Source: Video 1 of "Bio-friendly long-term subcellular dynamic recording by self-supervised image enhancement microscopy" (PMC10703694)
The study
The authors present DeepSeMi, a self-supervised neural network that removes noise from fluorescence videos and is trained on noisy recordings only. They test it on several samples and microscopes.

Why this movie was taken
To compare raw and processed recordings of one living L929 (mouse fibroblast) cell on a confocal microscope in low light. Green is mitochondria, blue peroxisomes, red Golgi (probably TOM20-GFP, TagBFP-SKL and SiT-mApple, the labels named for a related recording). Top: raw; bottom: denoised. Insets plot intensity along the green line. A later part shows computed masks, not fluorescence: grey segmentation (apparently mitochondria), green skeleton, red junctions, yellow endpoints. Printed clock 0 to 230.10 s (image 1771, about 0.13 s per image); the paper gives 180 s for a similar figure. Whether the clock restarts between parts is unsure. Label: ×10 speed. Scale bar 10 µm.

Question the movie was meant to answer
How do the organelle images, and the segmentation made from them, compare between raw and denoised recordings?

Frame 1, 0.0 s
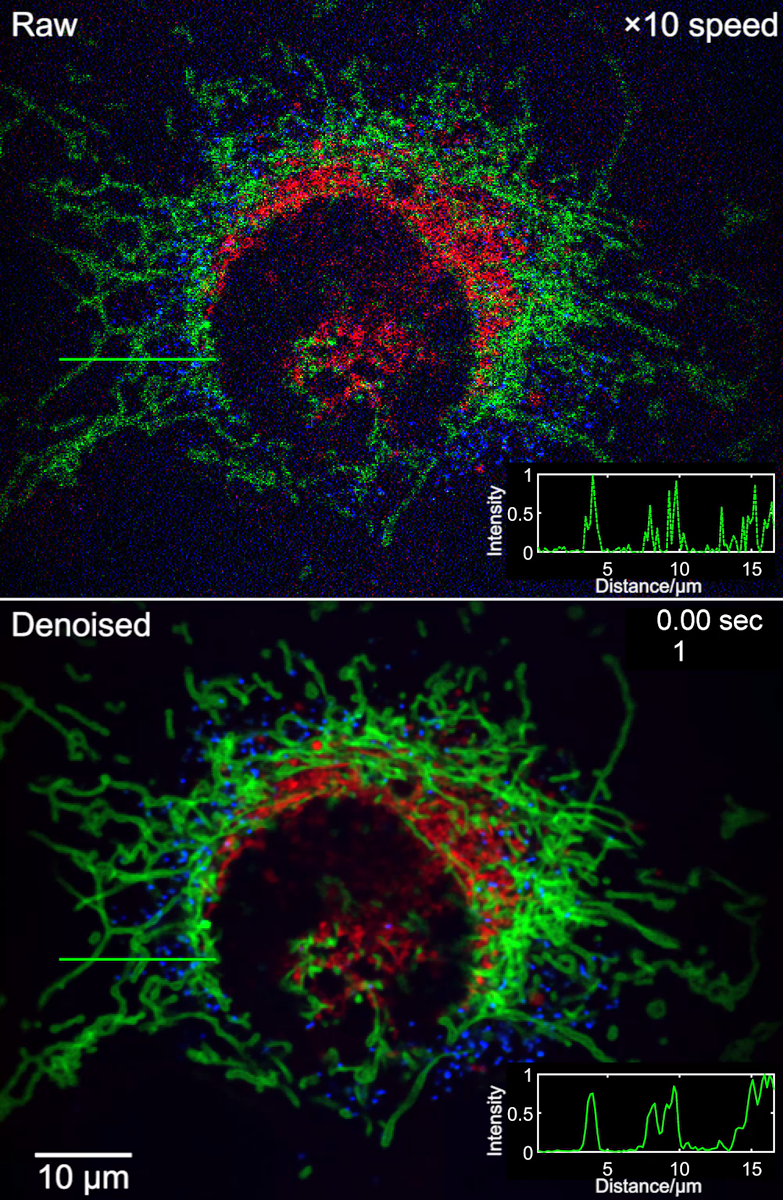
This is a living mouse fibroblast with three organelle systems labelled: mitochondria (probably by TOM20 on the outer membrane), peroxisomes (probably by a matrix-targeting SKL signal) and Golgi (probably by a sialyltransferase fusion). In fibroblasts generally, microtubules carry mitochondria outward and hold the Golgi near the centrosome, mitochondria remodel by fission and fusion, and peroxisomes handle lipid and peroxide metabolism, often beside mitochondria. Low light limits phototoxicity and bleaching but yields few photons, so the experiment asks whether denoising can recover these organelles well enough to follow and segment them.

At the start, the mitochondria are mostly long, some branched tubules, crowded around the nucleus and radiating outward, with a few short or ring-like ones at the edge. This argues against wholesale fragmentation. The Golgi forms a crescent along part of the unlabelled nucleus; a second Golgi patch, mixed with mitochondria, lies within the nuclear outline, probably above, below or in a fold of the nucleus. Peroxisomes are separate puncta scattered among the mitochondria.

The raw panel shows the same arrangement as broken grains. Along the profile, denoising keeps the main mitochondrial peaks near 4 and 8–10 µm but nearly removes a raw spike near 13 µm, which may be noise or a faint tubule. One image cannot show motion.

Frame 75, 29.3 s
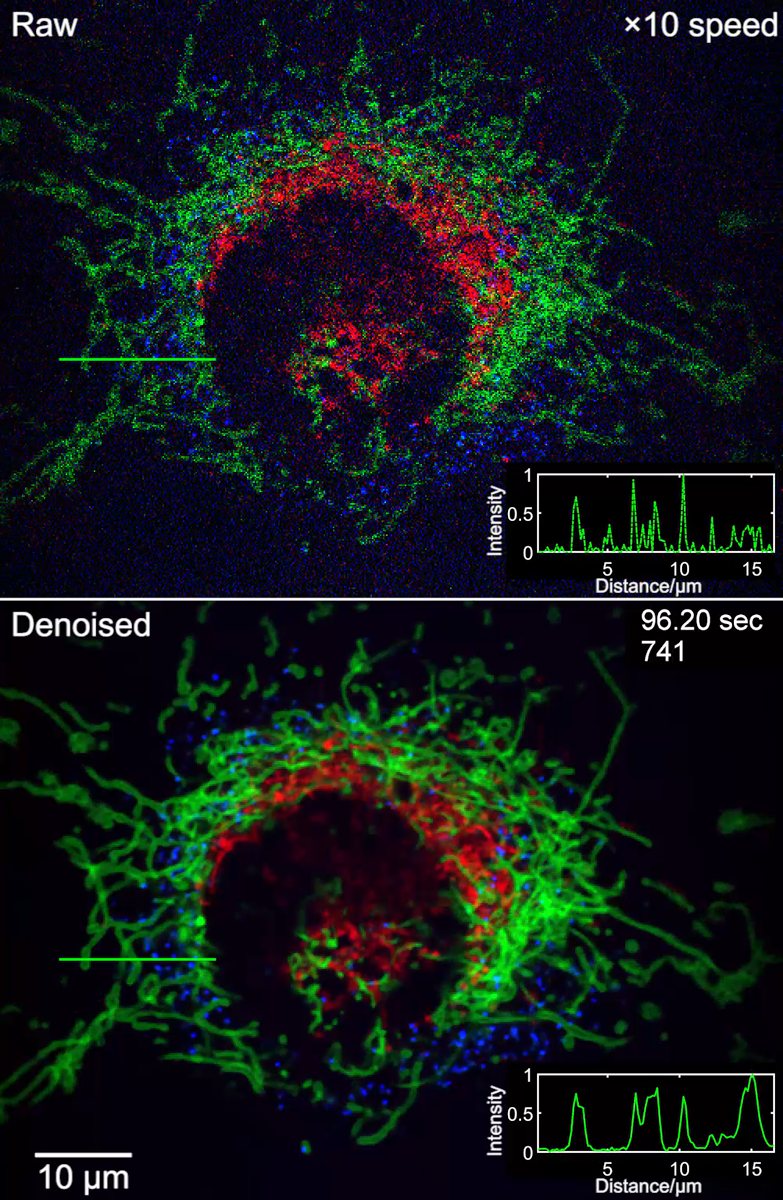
Over these 96 s (printed clock), mitochondria at the cell edge join and part while the cell keeps its overall layout. The Golgi crescent and the patch within the nuclear outline hold their places, consistent with stable anchoring.

The clearest event is a brief bridge. A small peripheral mitochondrion stretches back toward the cell from about 18 s, meets the tip of an outgoing tubule by 26 s, and by 30 s links it to the outer bent mitochondrion. The link thins to a thread by 38 s and is gone by about 42 s, as raw confirms. Thinning before it breaks suggests transient continuity more than overlap; in other cells, tension divides such thin tails (PMC10998583). The tubule along the nuclear flank, continuous until about 66 s, parts midway by 75 s. Its two ends stay in focus as they draw apart, so division, or separation of two mitochondria lying end to end, fits better than focus drift.

Along the profile, the outer tubule shifts from about 4 to 3 µm, a net 10 nm/s, far slower than motor-driven runs. A long peripheral tubule goes from curved to sharply kinked by about 38 s, as if pulled or held at one point. Below the nucleus, a second thin mitochondrion comes to lie beside an extended tube from about 43 s, and their outer ends meet by 53 s to form an apparent hook.

The new denoised peak near 10.3 µm coincides with a raw spike, supporting a real mitochondrion there.

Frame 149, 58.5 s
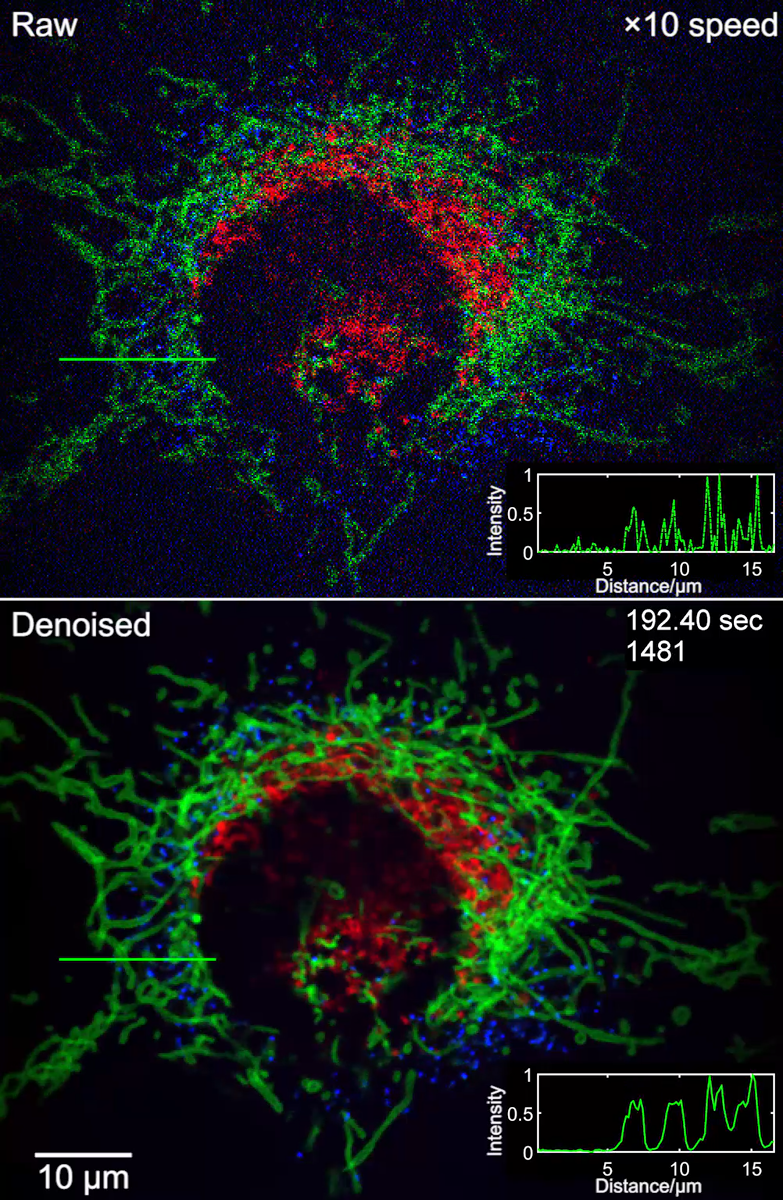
Mitochondria keep rearranging from 96 to 192 s (printed clock), but few sustain one direction, so reversible pulling, bending and recoil fits better than steady transport. The outer tubule on the profile drifts back from about 3 to 4 µm and leaves the line by about 134 s as it shortens, so the earlier 10 nm/s was only part of a back-and-forth excursion. The kinked tubule holds its bend until about 144 s, then its shaft straightens by about 161 s, in raw too, as if an attachment or pull were released; its outermost tip stays bent. Below the nucleus, the hook comes apart by about 112 s: its short arm pulls off and moves outward as a separate thin mitochondrion. By 178 s the longer tube meets it again to form a fork, through fusion or overlap.

Where the flank tubule parted, the gap persists. The upper piece stays along the nucleus and its free end turns toward a Golgi-side tubule by about 155 s, while the lower piece draws back into a loop beside the Golgi. Both pieces remain in focus, which supports real separation. The Golgi and peroxisome clusters largely keep their places, and the mitochondria remain mostly tubular, with no sign of widespread fragmentation.

New mitochondrial peaks near 9.5 and 12–13 µm match raw signal, so denoising is not inventing them.

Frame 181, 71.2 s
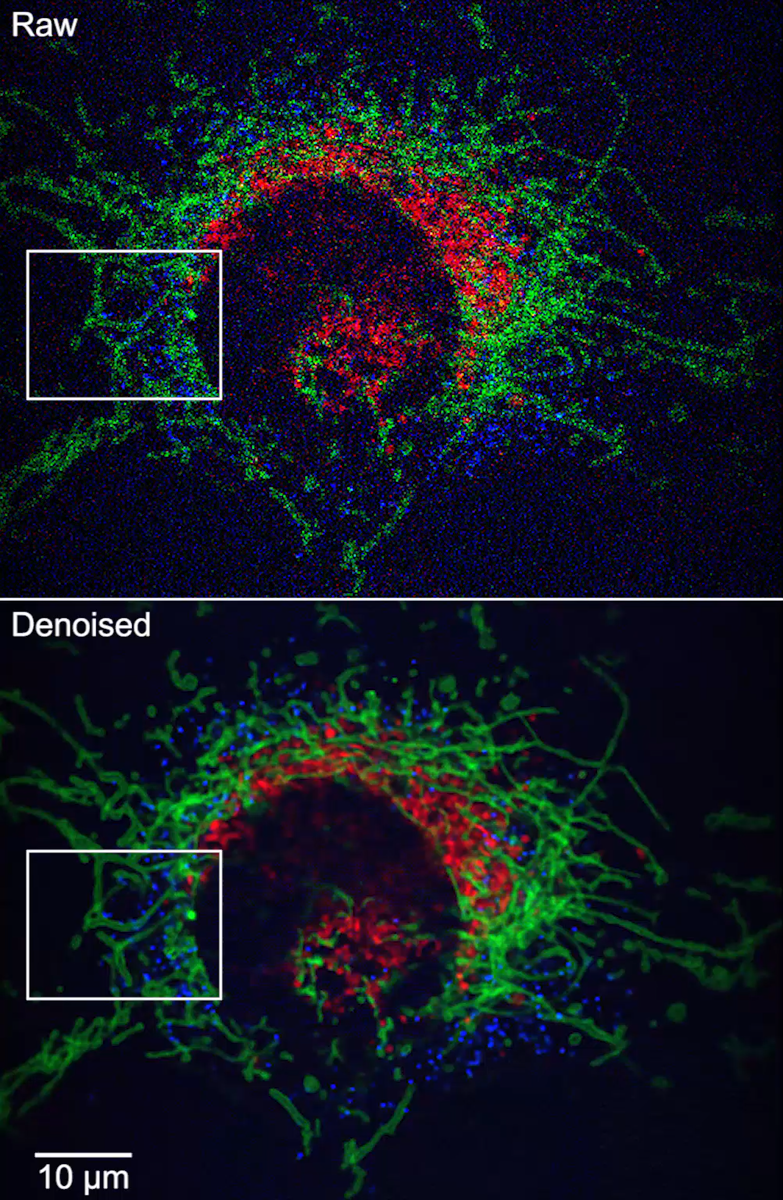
Mitochondria at the cell edge still extend and bend while the perinuclear organelles stay anchored through the last clocked image (231.4 s); the current panel has no clock. A thin tubule crossing the long peripheral one shoots outward, from about 2 µm past the crossing at 193 s to about 14 µm by 216 s. It averages about 0.5 µm/s, with a final burst above 1 µm/s, then draws back 4–5 µm by 231 s. Raw follows the extension. This speed and reversal resemble the dynamic tubulation driven in other cells by the kinesin KIF5B (PMC7478960). The long tubule itself bends near 207–213 s, putting out a short side spike at the bend, seen in raw too, then bows into a smooth arc by 220 s. The spike suggests a pull at one point, so its earlier straightening was not a lasting release. Below the nucleus, a short mitochondrion moves outward by roughly 3–4 µm.

Along the profile, the 9.5 µm mitochondrion fades by about 207 s and is back by 229 s, while another signal visits near 1 µm at 217–220 s with a matching raw peak. The Golgi holds its place, and its grainier look may reflect different rendering, so it is not evidence of fragmentation. The boxed region holds sparse mitochondrial branches with interspersed peroxisomes.

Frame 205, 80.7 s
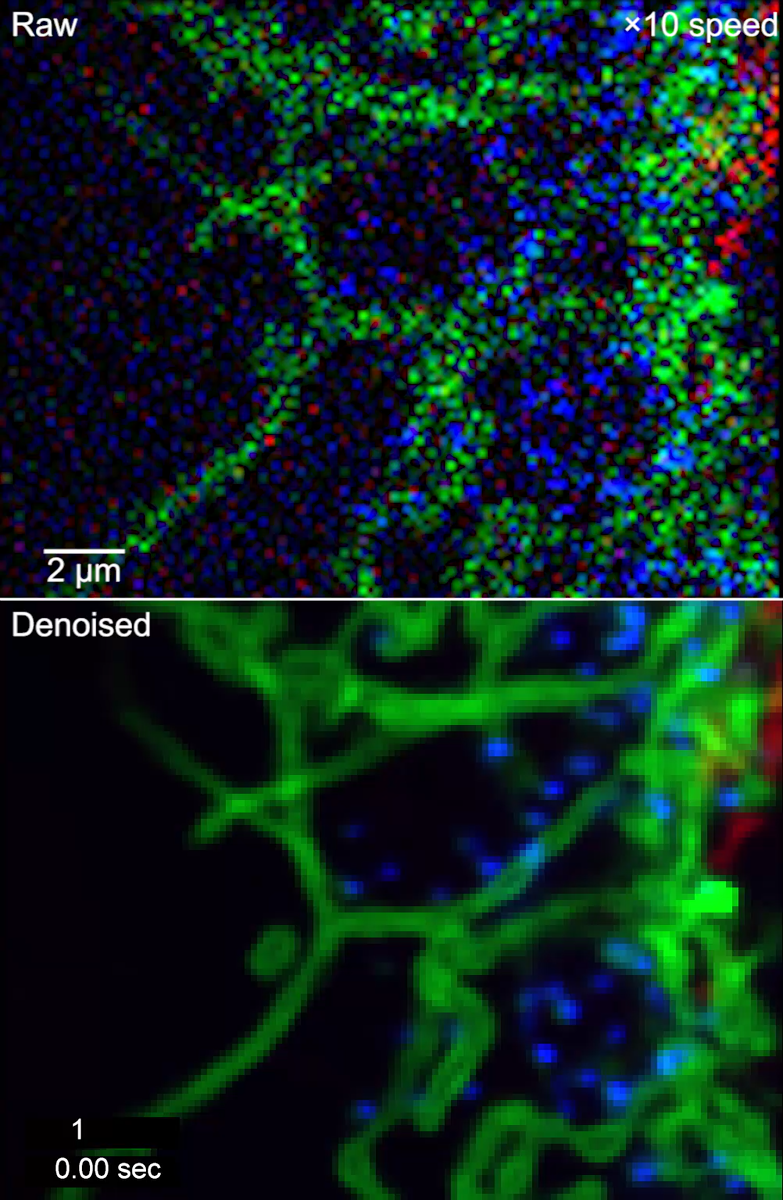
No cell behaviour can be read from this interval: the overview of the cell is a held still, and the enlarged view opens at image 1, 0.00 s. It shows the same organelle arrangement as the boxed region in the first overview image, so this is an earlier state, not a continuation.

At the nuclear flank, mitochondria form a loose network of tubules meeting at what look like three-way junctions, with a small rounded mitochondrion about 1 µm across beside one long arm. Fusion typically builds such junctions, but crossing tubules could look alike. Several mitochondria show bright edges around a darker core, as expected if TOM20 marks the outer membrane; the raw grains follow the main arms and junction but do not resolve those walls.

Peroxisomes cluster in the spaces the network encloses, and some overlap an oblique tubule. In other cells the two organelles form membrane contacts that support shared lipid metabolism, but here the overlap could simply be proximity below confocal resolution; staying together as the tubule moves would favour attachment.

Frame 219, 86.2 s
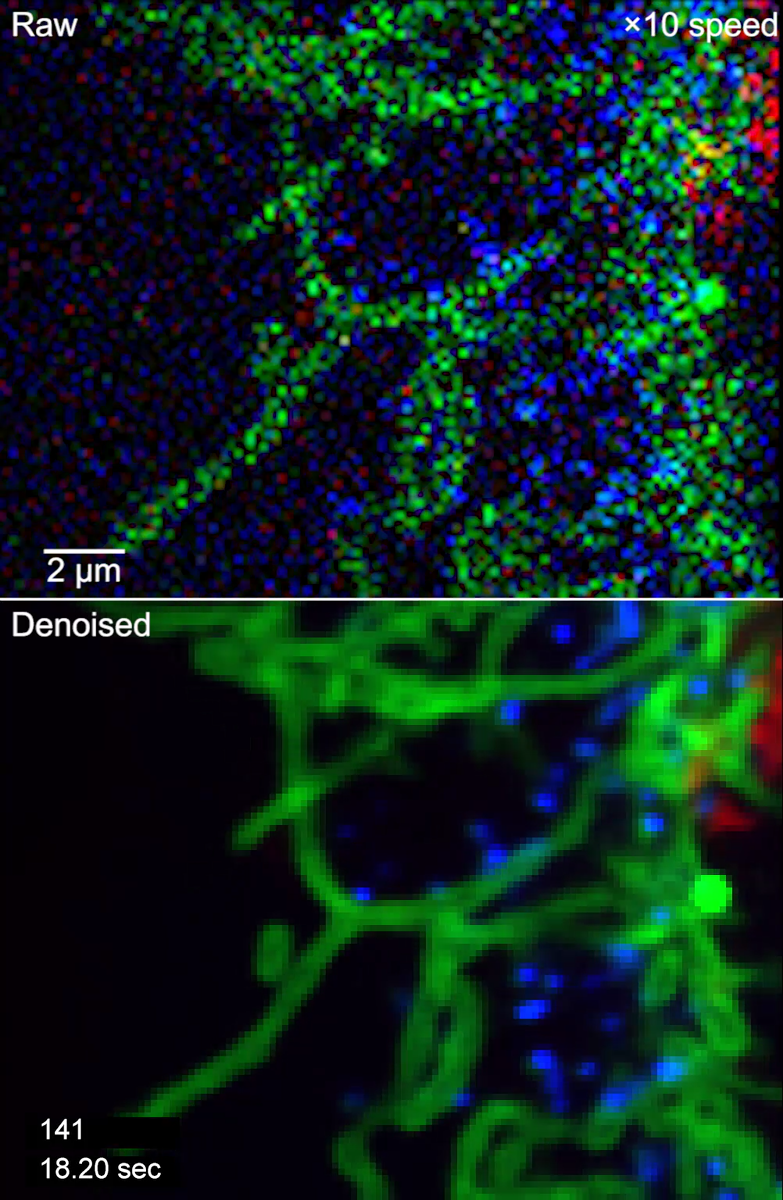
The mitochondrial network changes shape within seconds while most of its connections hold. A thin outer tubule sweeps about 2 µm inward in roughly 12 s and by 15.6 s is no longer distinct from its neighbour, through alignment, fusion or loss of focus. Raw grains support the sweep, but its doubled outline midway is probably temporal smearing, not branching. Motor pulling or recoil could drive this. Its departure leaves a straight oblique tubule crossing the network, so this apparent junction was at least partly overlap; the junction at the base of the long arm persists, favouring real continuity there.

The long arm straightens against the small mitochondrion, touching or overlapping it around 6.5–9 s, but they separate again, so no lasting fusion followed. Peroxisomes remain along the other oblique tubule as its inner end bends upward, compatible with tethering but not proof. Near the Golgi, an irregular bright mitochondrial body rounds up to about 1 µm in both panels; local swelling, rounding or a change in orientation could explain it.

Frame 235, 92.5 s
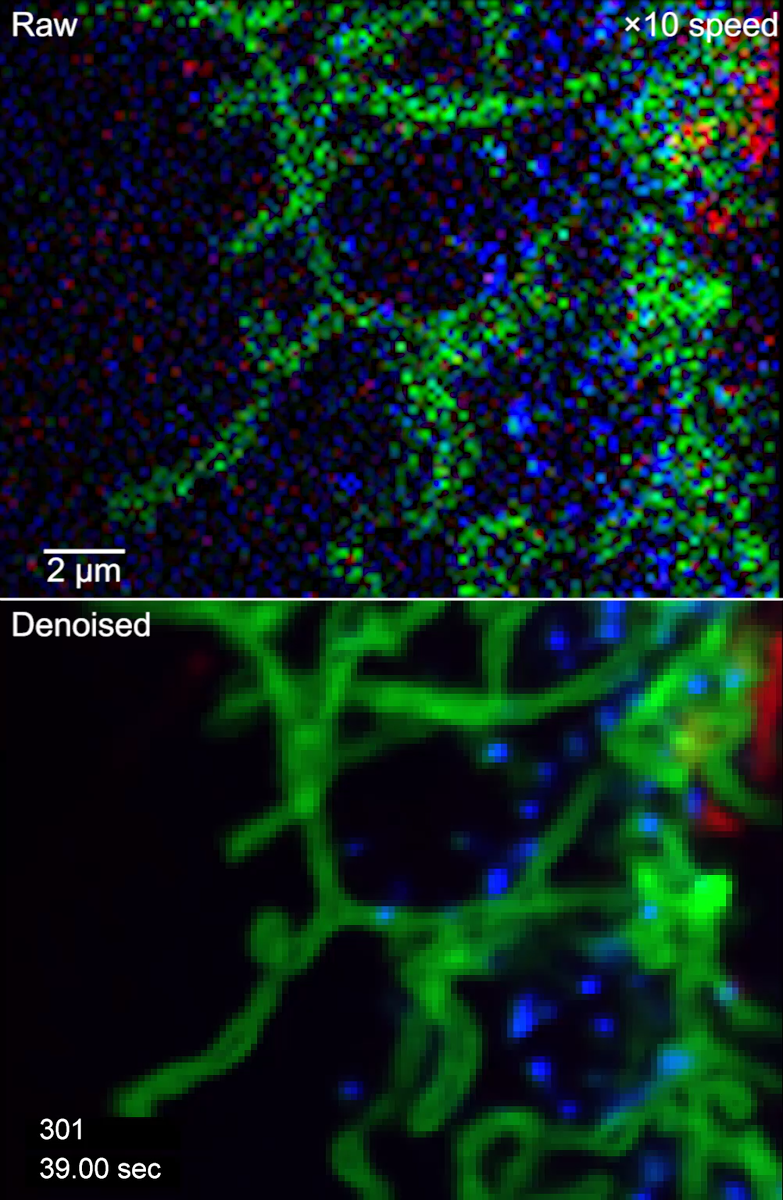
The network keeps remodelling locally while its main junction holds, now for 39 s in this view, strengthening the case for real continuity there. The small mitochondrion closes its gap with the long arm and from about 32 s stays against it, rounded, where the arm has kinked. Contact lasts longer than the earlier brief touch, so early fusion is possible, but without evidence of matrix mixing it could equally be docking or overlap.

The outer end of the oblique tubule swings toward the vertical tubule by 32.5 s and back by 39 s, as if pivoting at their crossing, another reversible pull. Above it, bundled mitochondria spread into separate tubules that converge on the vertical one.

A peroxisome stays beside the main junction throughout, consistent with tethering or confinement. Near the Golgi, the rounded mitochondrial body becomes irregular again by 39 s in both panels, favouring a reversible shape or orientation change over progressive swelling.

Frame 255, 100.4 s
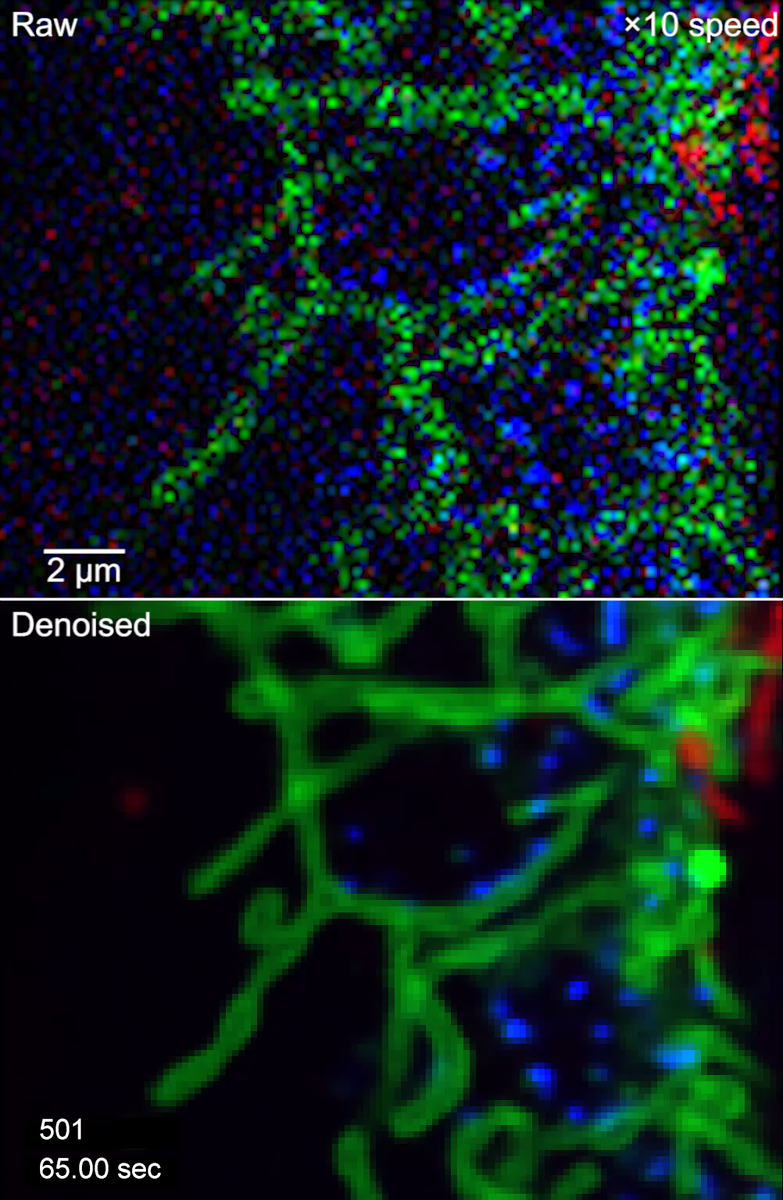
A thin mitochondrion crosses the space enclosed by the network, the clearest directed movement in this view. It emerges beside the vertical tubule by about 48 s, spans the gap at 52 s, and by 56 s lies free on the Golgi-facing side. It covers about 3 µm at roughly 0.3 µm/s, a speed that suggests motor transport. Raw grains follow the crossing. It may have budded off by fission or simply separated after overlapping. By 65 s it forms a fork with the inner tubule, so docking or fusion is possible.

Elsewhere, movements stay short and reversible: the oblique tubule extends about 1.4 µm outward, while the short tubule above it reaches out, then draws back into a knob. The band running from the main junction toward the Golgi separates into two tubules, so part of it was bundling. Peroxisomes line the shifted upper tubule, compatible with tethering. The small mitochondrion remains curled against the long arm, still without proof of fusion, and the bright body near the Golgi is round again, supporting a reversible shape change.

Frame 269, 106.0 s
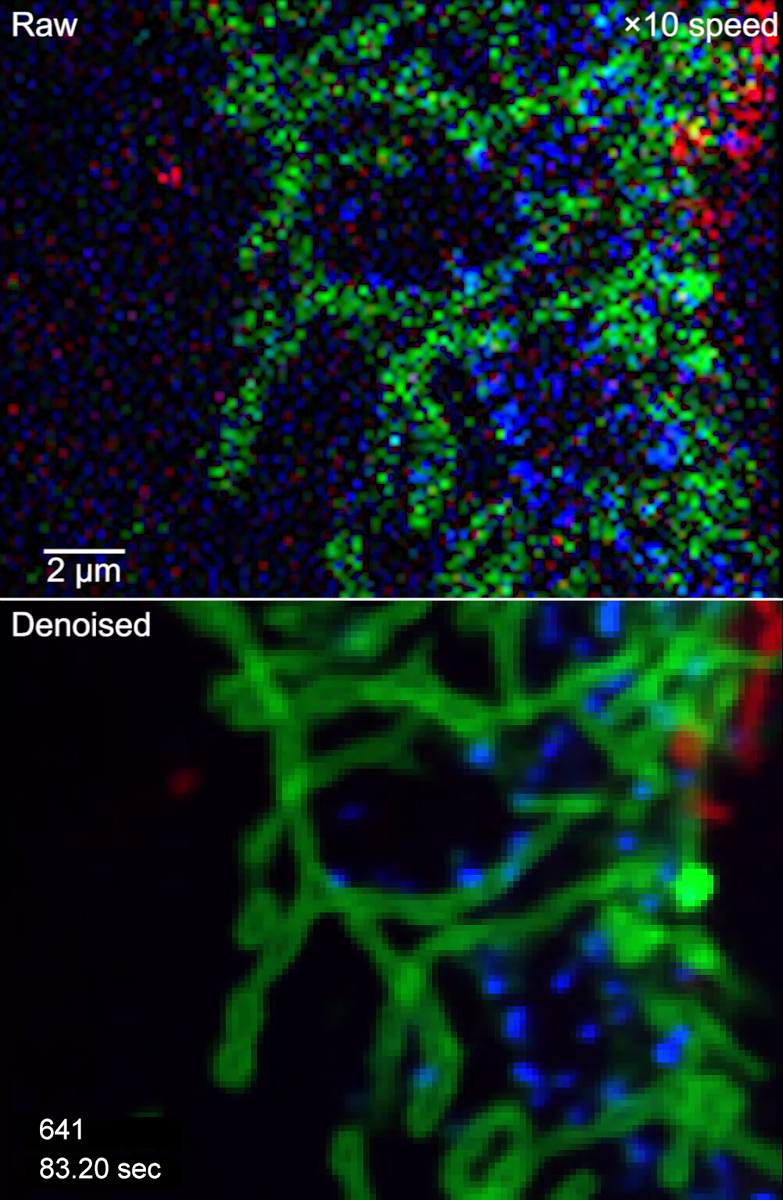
The outer network now folds inward, which fits pulling or recoil along shared cytoskeletal tracks. The oblique tubule swings against the vertical one by 71.5 s, pivoting at their crossing, and ends close to the curled small mitochondrion. The long arm follows more slowly: its tip moves about 1.8 µm inward by 83 s and the arm looks roughly 1 µm shorter, through retraction or tilting out of focus. Raw grains support both movements.

The junction at the arm's base persists, but the descending tubule's attachment slides about 1.5 µm toward it, opening a triangular gap. A junction sliding along the tubule or bundled mitochondria separating could do this.

The upper tubule bows down to a peroxisome that has barely moved, so here the mitochondrion makes the approach; attachment remains unproven. The fork formed earlier lasts another 18 s, making brief overlap less likely, though docking and fusion remain possible. The body near the Golgi stays round.

